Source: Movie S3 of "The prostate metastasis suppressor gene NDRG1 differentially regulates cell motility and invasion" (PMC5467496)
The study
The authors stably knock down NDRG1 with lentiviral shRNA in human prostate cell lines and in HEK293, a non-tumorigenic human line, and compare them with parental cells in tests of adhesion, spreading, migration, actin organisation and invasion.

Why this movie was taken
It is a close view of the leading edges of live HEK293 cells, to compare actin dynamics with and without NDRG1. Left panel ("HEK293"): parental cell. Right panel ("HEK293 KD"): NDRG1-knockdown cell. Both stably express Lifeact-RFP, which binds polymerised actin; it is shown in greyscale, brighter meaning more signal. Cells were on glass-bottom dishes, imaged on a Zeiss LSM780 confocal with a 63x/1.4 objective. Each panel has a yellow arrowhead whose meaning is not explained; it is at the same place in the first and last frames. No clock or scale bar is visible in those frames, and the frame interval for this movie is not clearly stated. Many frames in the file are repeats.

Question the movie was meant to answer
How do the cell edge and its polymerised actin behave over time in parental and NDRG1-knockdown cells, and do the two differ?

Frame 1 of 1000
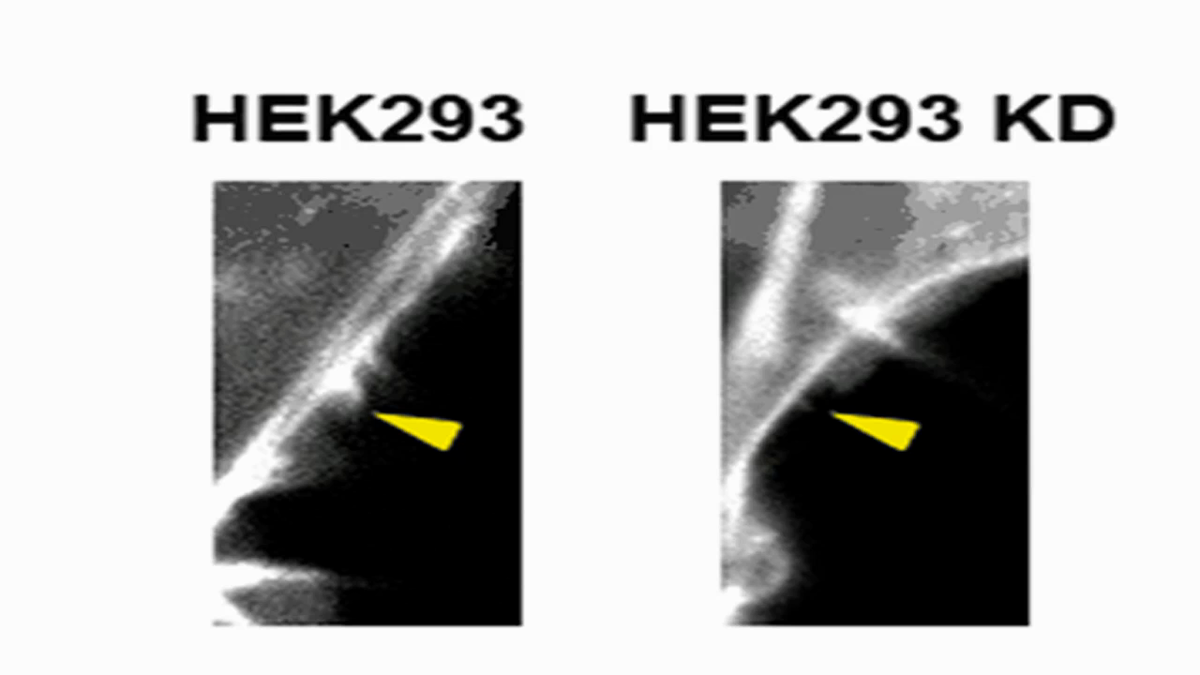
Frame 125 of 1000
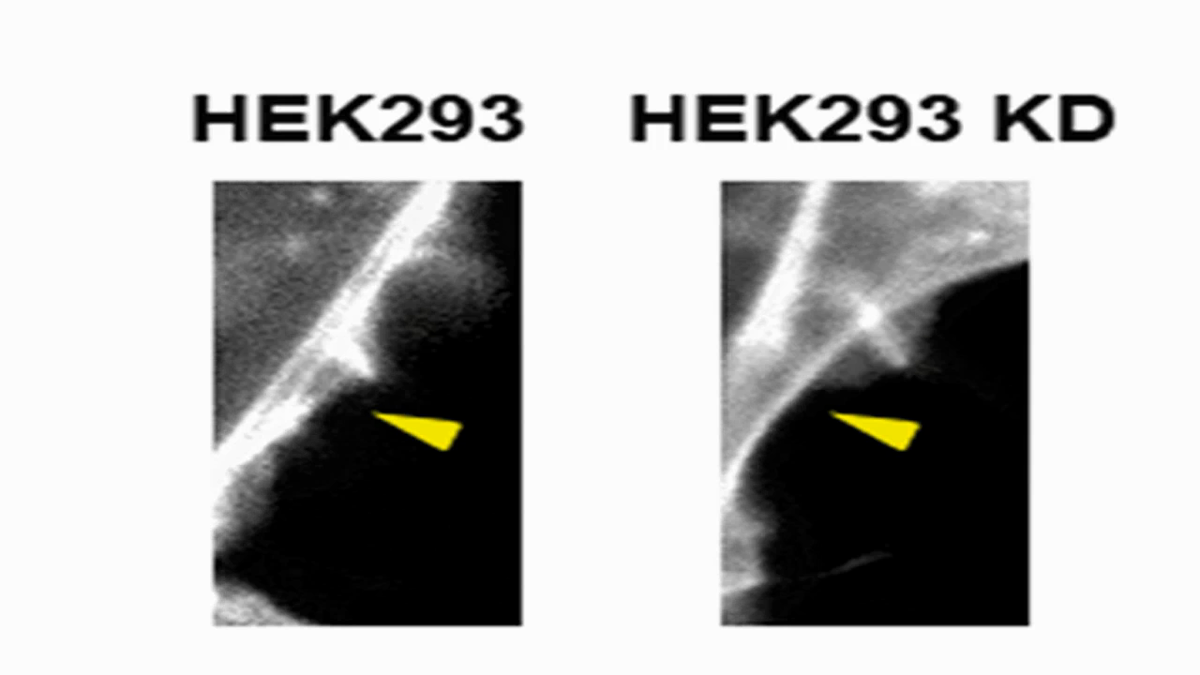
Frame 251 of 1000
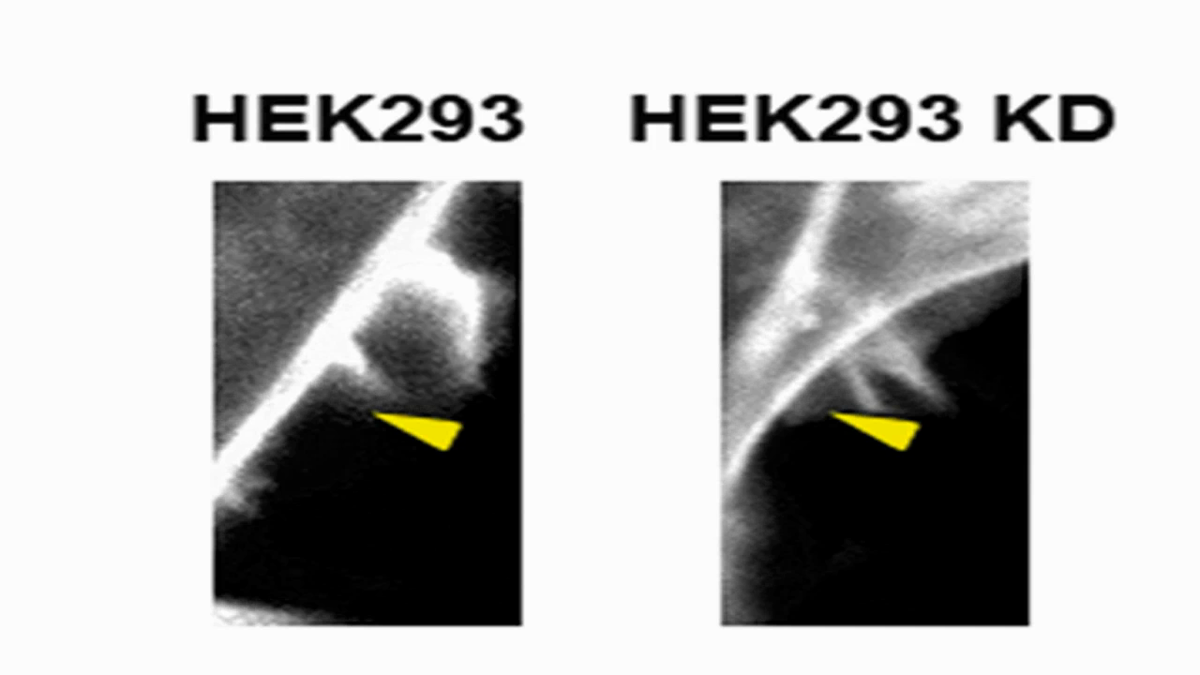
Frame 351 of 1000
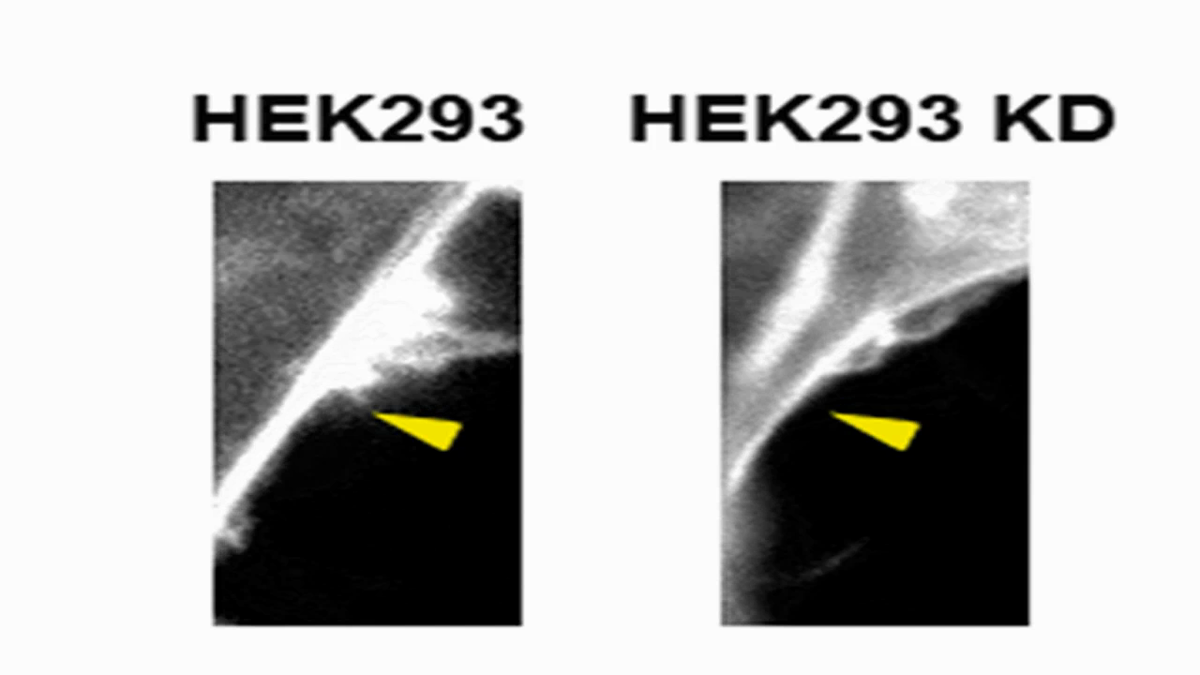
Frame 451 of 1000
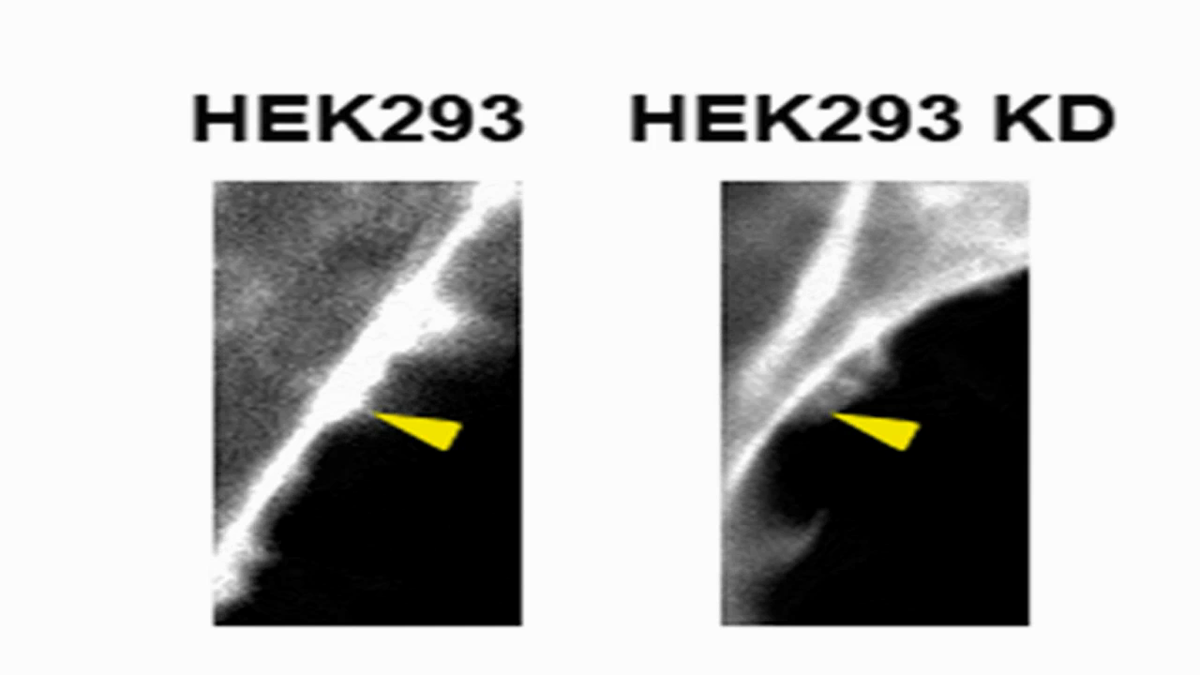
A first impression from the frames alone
The knockdown deep bundle may be a boundary between two cells, not a stress fibre inside one. Seen: the interior on the panel-edge side of the bundle becomes an even, dim grey with a few puncta. The interior on the other side stays brighter and more textured, with a dark pocket beside the bundle. The brightness step follows the bundle as it slides and is clearest from about frame 731 on. The bundle and marginal cable converge in a Y shape. Established: HEK293 cells often grow in contact, and junctional actin belts can join free-edge cables into one multicellular cable. Inference: the bundle could be a junction between cells with different Lifeact levels. Its slide would then be junction movement, and the bowed margin would be shared by two cells, which would undermine the one-cell comparison. A nucleus or a thickness step in one cell could give a similar contrast.

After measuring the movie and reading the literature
Actin bundle is probably inside one cell
In the one knockdown cell margin filmed, a bright actin cable that looked like a border between two touching cells is more likely a cable inside one cell, because brightness on its two sides is almost equal at first and the cable fades while the later difference remains; no membrane or nuclear marker was imaged to prove it.

The first reader asked whether the deep actin bundle in the knockdown panel is a border between two cells. The decisive tests, a membrane or nuclear marker and the full-resolution field, are not available, so this reading is disfavoured rather than refuted. One bundle in one panel was examined.

What is seen. Across 40 distinct images the bundle slides toward the free margin at about 2.6 panel pixels per image, meets the marginal cable in a Y and fades. A brightness step above 1.2-fold lies beside it in 30 of 30 measurements from the last ten images, but in only 1 of 21 from images 4-10. An artificial 1.5-fold step added there was found in 21 of 21, so a step of that size would not have been missed. The step grows mainly because the inner side dims: a fixed inner patch halves while an outer patch ends where it began. After the bundle has faded the step is still present in 15 of 15.

What speaks against a clean story. One of the three bands steps by images 11-20, while the bundle is bright. The late size depends on where the inner side is measured: 25 of 30 with a closer window. The parental interior, which has no bundle, exceeds 1.2 in 52 of 135 measurements, so a step in any one image is unremarkable. The claimed texture difference is not supported.

What it most likely means. Two cells with different probe levels should differ from the start, and a junction should not vanish while both sides persist. Within one isolated knockdown cell in Movie S2, the left rim is over 1.5 times brighter than the centre in 33 of 33 images, the right rim in 28 of 33. Figure 5C supplies context: its tiles match the S3 sequences by eye, and its still shows one compact island with a dim centre and the box on its margin. I infer an internal bundle at the rim of the dim cell body, about 75% likely; the two-cell reading keeps about 12%. The still is too coarse to exclude overlap or a small second cell.

Untested. Why the inner side dims, what moves the bundle, and any role of NDRG1.

Known work. Bundles fusing within single cells are described in PMC4714978, where they move inward; outward sliding here is a single unexplained example. Multicellular cables are known in epithelial sheets (PMC4309897). The source passages I read do not discuss the bundle.

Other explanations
1) Two cells with different Lifeact levels, bundle = junction. About 12%. For: step at the bundle in 30 of 30 late band-images, Y convergence; HEK293 cells do grow in contact (established). Against: 1 of 21 early band-images; bundle fades while the step stays (15 of 15); one island in the still. Not excluded: equal expression at first view, overlapping cells, or a small second cell in the lower-right lobe; a step smaller than about 1.2 would be missed.
2) Focus or tilt change within one cell. About 8% as the whole cause; may contribute. For: bundle and inner side dim together and soften late. Against: cable stays bright, though saturated, and the bundle moves steadily.
3) Bleaching, scaling, repeats or compression. Under 3%. Uniform scaling cannot halve one patch and leave the other at 169 to 172.
4) Ordinary interior mottling that happens to lie beside the bundle. Minor, 2-3% as the whole cause. For: bundle-free parental ratios above 1.2 in 52 of 135. Against: the step persists in all three bands for the last ten images.

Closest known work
Nearest opened: PMC4714978. Curved arcs fuse laterally into thick bundles inside single U2OS cells, often where they meet other fibres. Same: bundles joining within one cell. Differs: flow there is toward the centre, here toward the margin; other cell line and probe. What is left as new: only one example of outward sliding with a growing brightness difference, mechanism untested.
PMC4309897 (opened): multicellular actin cables at epithelial gaps need intact junctions; precedent for the two-cell reading. Differs: confluent keratinocyte sheets.
PMC7877910 (abstract only): cortical stress fibres form preferentially under the nucleus. Differs: assembly, not sliding.
PMC1952073 (abstract only): NDRG1 in E-cadherin recycling; not this bundle.
PMC5467496: source, opened in part.

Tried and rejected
Template matching S3 to S2: scores above 1 and nulls as high as real pairs, invalid. Texture drift beside the bundle: about zero, but the control recovered only 0.8 of an imposed 2.6 px, so 'flanks stand still' is not claimed. Steepest-gradient tracking (r 0.96-0.98) was mostly the bundle's own flank, circular. Texture difference beyond brightness: not found. My earlier argument that images 4 and 7 are free of posterisation was too strong: flatness is similar in later images. Bundle-free parental null: broad, so single-image step size is not used as evidence.

